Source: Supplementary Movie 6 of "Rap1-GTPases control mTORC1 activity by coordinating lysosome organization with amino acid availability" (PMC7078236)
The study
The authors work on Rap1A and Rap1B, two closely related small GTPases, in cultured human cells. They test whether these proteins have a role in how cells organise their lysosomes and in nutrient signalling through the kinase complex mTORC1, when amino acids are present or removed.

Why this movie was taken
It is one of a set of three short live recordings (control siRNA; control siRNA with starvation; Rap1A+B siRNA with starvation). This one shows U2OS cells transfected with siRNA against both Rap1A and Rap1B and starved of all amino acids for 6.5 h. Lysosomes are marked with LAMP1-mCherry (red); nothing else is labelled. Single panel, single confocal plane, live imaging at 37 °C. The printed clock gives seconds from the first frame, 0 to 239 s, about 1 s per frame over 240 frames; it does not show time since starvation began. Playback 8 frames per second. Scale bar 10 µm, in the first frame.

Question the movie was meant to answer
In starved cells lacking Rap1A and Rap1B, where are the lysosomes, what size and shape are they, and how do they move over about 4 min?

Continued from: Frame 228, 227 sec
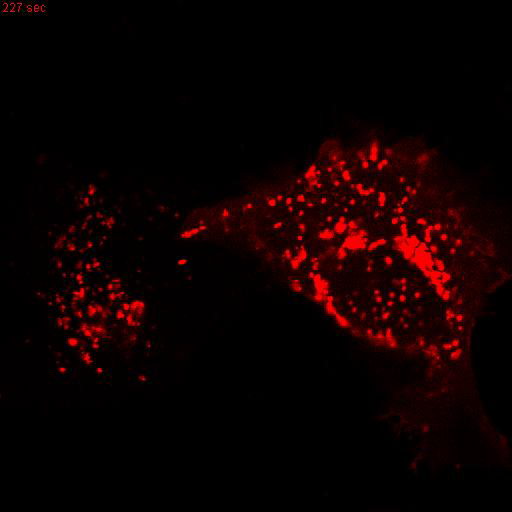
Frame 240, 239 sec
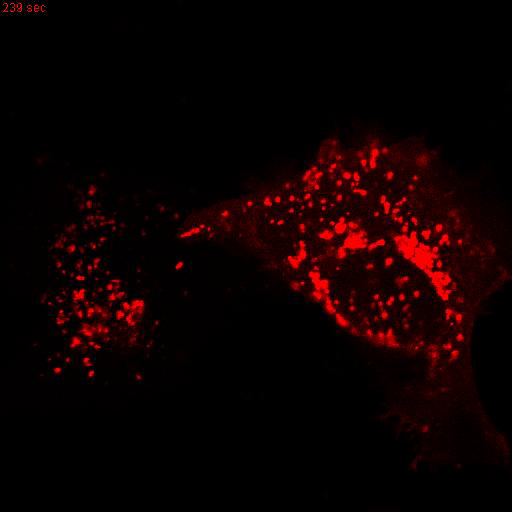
Lysosomes undock from the main band once more: the beaded file at its upper end breaks up by about 231-233 s, and by 239 s several bodies form a short chain nearer the upper margin. Close by, a curved string of lysosomes at 229 s splits within about 4 s. In the rounded area the opposite happens, as neighbouring puncta come together into one body from about 233 s. The short rod beside the central mass has lasted nearly 50 s, and the tip row persists. The isolated lysosome between the cells steps about 1 µm toward the neighbour around 231-233 s and turns its long axis, so motor-driven steps continue to the end.

Over 4 min, lysosomes stayed mobile and often regrouped reversibly, around masses that held their place and probably include packed, docked lysosomes. In the brighter cell, the mean distance of lysosomal signal from the middle of the rounded area hardly changed (about 16 to 17 µm), so there was no inward drift. I leaned too heavily on that absence: after 6.5 h of starvation, any redistribution could already be complete, and the masses around the rounded area may be perinuclear. The starved control recording shows what it could have looked like, a single tight central cluster, but one cell per condition cannot establish what Rap1 loss does.

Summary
Lysosome position reflects a balance between kinesin- and dynein-driven transport, pausing, tethering and contact with other lysosomes. In the brighter starved, siRNA-treated cell, large masses held their places for 239 s while small lysosomes around them moved in short bursts and regrouped within seconds. At the upper margin, puncta clustered by 62-68 s, spread by 178-182 s and regathered by 197 s. Contacts often reversed: two bodies joined at 72 s and parted by 79 s, and a group near the lower protrusion went from an open U (0 s) to a ring (79 s), then opened, re-formed and split (95-116 s). The main band's core persisted while bodies left its edges, and its continuous tail at 0 s was separate bodies by 239 s. This suggests docking more than lasting fusion. Longer runs also occurred: one peripheral lysosome in the neighbour ran about 7 µm inward (34-37 s), 6 µm outward (49-53 s) and 10 µm inward (79-84 s), at about 1.5-2.5 µm/s, so motors carried it both ways. An isolated lysosome between the cells moved about 4 µm toward the brighter cell between 56 and 116 s, then lay about 2 µm back by 169 s.

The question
This movie answers the question partly. In the brighter cell, lysosomes occupy the upper periphery and protrusions, and masses arc around a rounded area with weaker LAMP1 haze, probably the nucleus, so some may be perinuclear (0, 116, 239 s). Sizes run from puncta of about 1 µm to masses several µm across, with occasional rods; saturation prevents telling enlarged lysosomes from packed ones. Motion is mostly short and local around static masses, with occasional runs of 6-10 µm, and the population's mean distance from the middle of the rounded area hardly changes (about 16 to 17 µm). The neighbour's lysosomes are smaller and spread out, denser in one half, with similar overall turnover. In the companion recordings, a starved control cell keeps its lysosomes in one central cluster (half the signal within about 5 µm of its middle, against about 14 µm here), whereas a control cell without starvation looks as dispersed as this one (about 12 µm). That fits Rap1 being needed for starvation-induced gathering, but one brightly labelled cell per condition, one plane, and no nuclear marker or mTORC1 readout leave this unproven.

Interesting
1. The main band and central mass kept stable cores while lysosomes joined and left their edges. Tethering or crowding may hold the core. In HeLa cells, perinuclear Rab34-positive membranes contact lysosomes and restrict their motility (PMC4893818), a possible model. I am confident of the pattern, not the cause. Photoactivating lysosomes in the core would measure exchange; super-resolution or electron microscopy would show whether membranes are separate.

2. The body at the protrusion's tip, about 3 µm long at 0 s, gained a lysosome at 86 s, drew out to about 5 µm by 169 s, was a row of pieces about 7 µm long by 197 s, and was rod-like again at 227-239 s. Aligned lysosomes fit best. A tubule remains possible, as in the autolysosome tubulation seen after 8 h of starvation in other cells (PMC6697732). Imaging dextran or an acidity dye with microtubules could distinguish them.

3. The two cells differ: the brighter one has bulky masses and faint LAMP1 at its edge. Overexpression could promote clustering, or knockdown may vary; I am unsure which. Endogenously tagged LAMP1, Rap1 staining per cell, and siRNA-resistant rescue would test this.

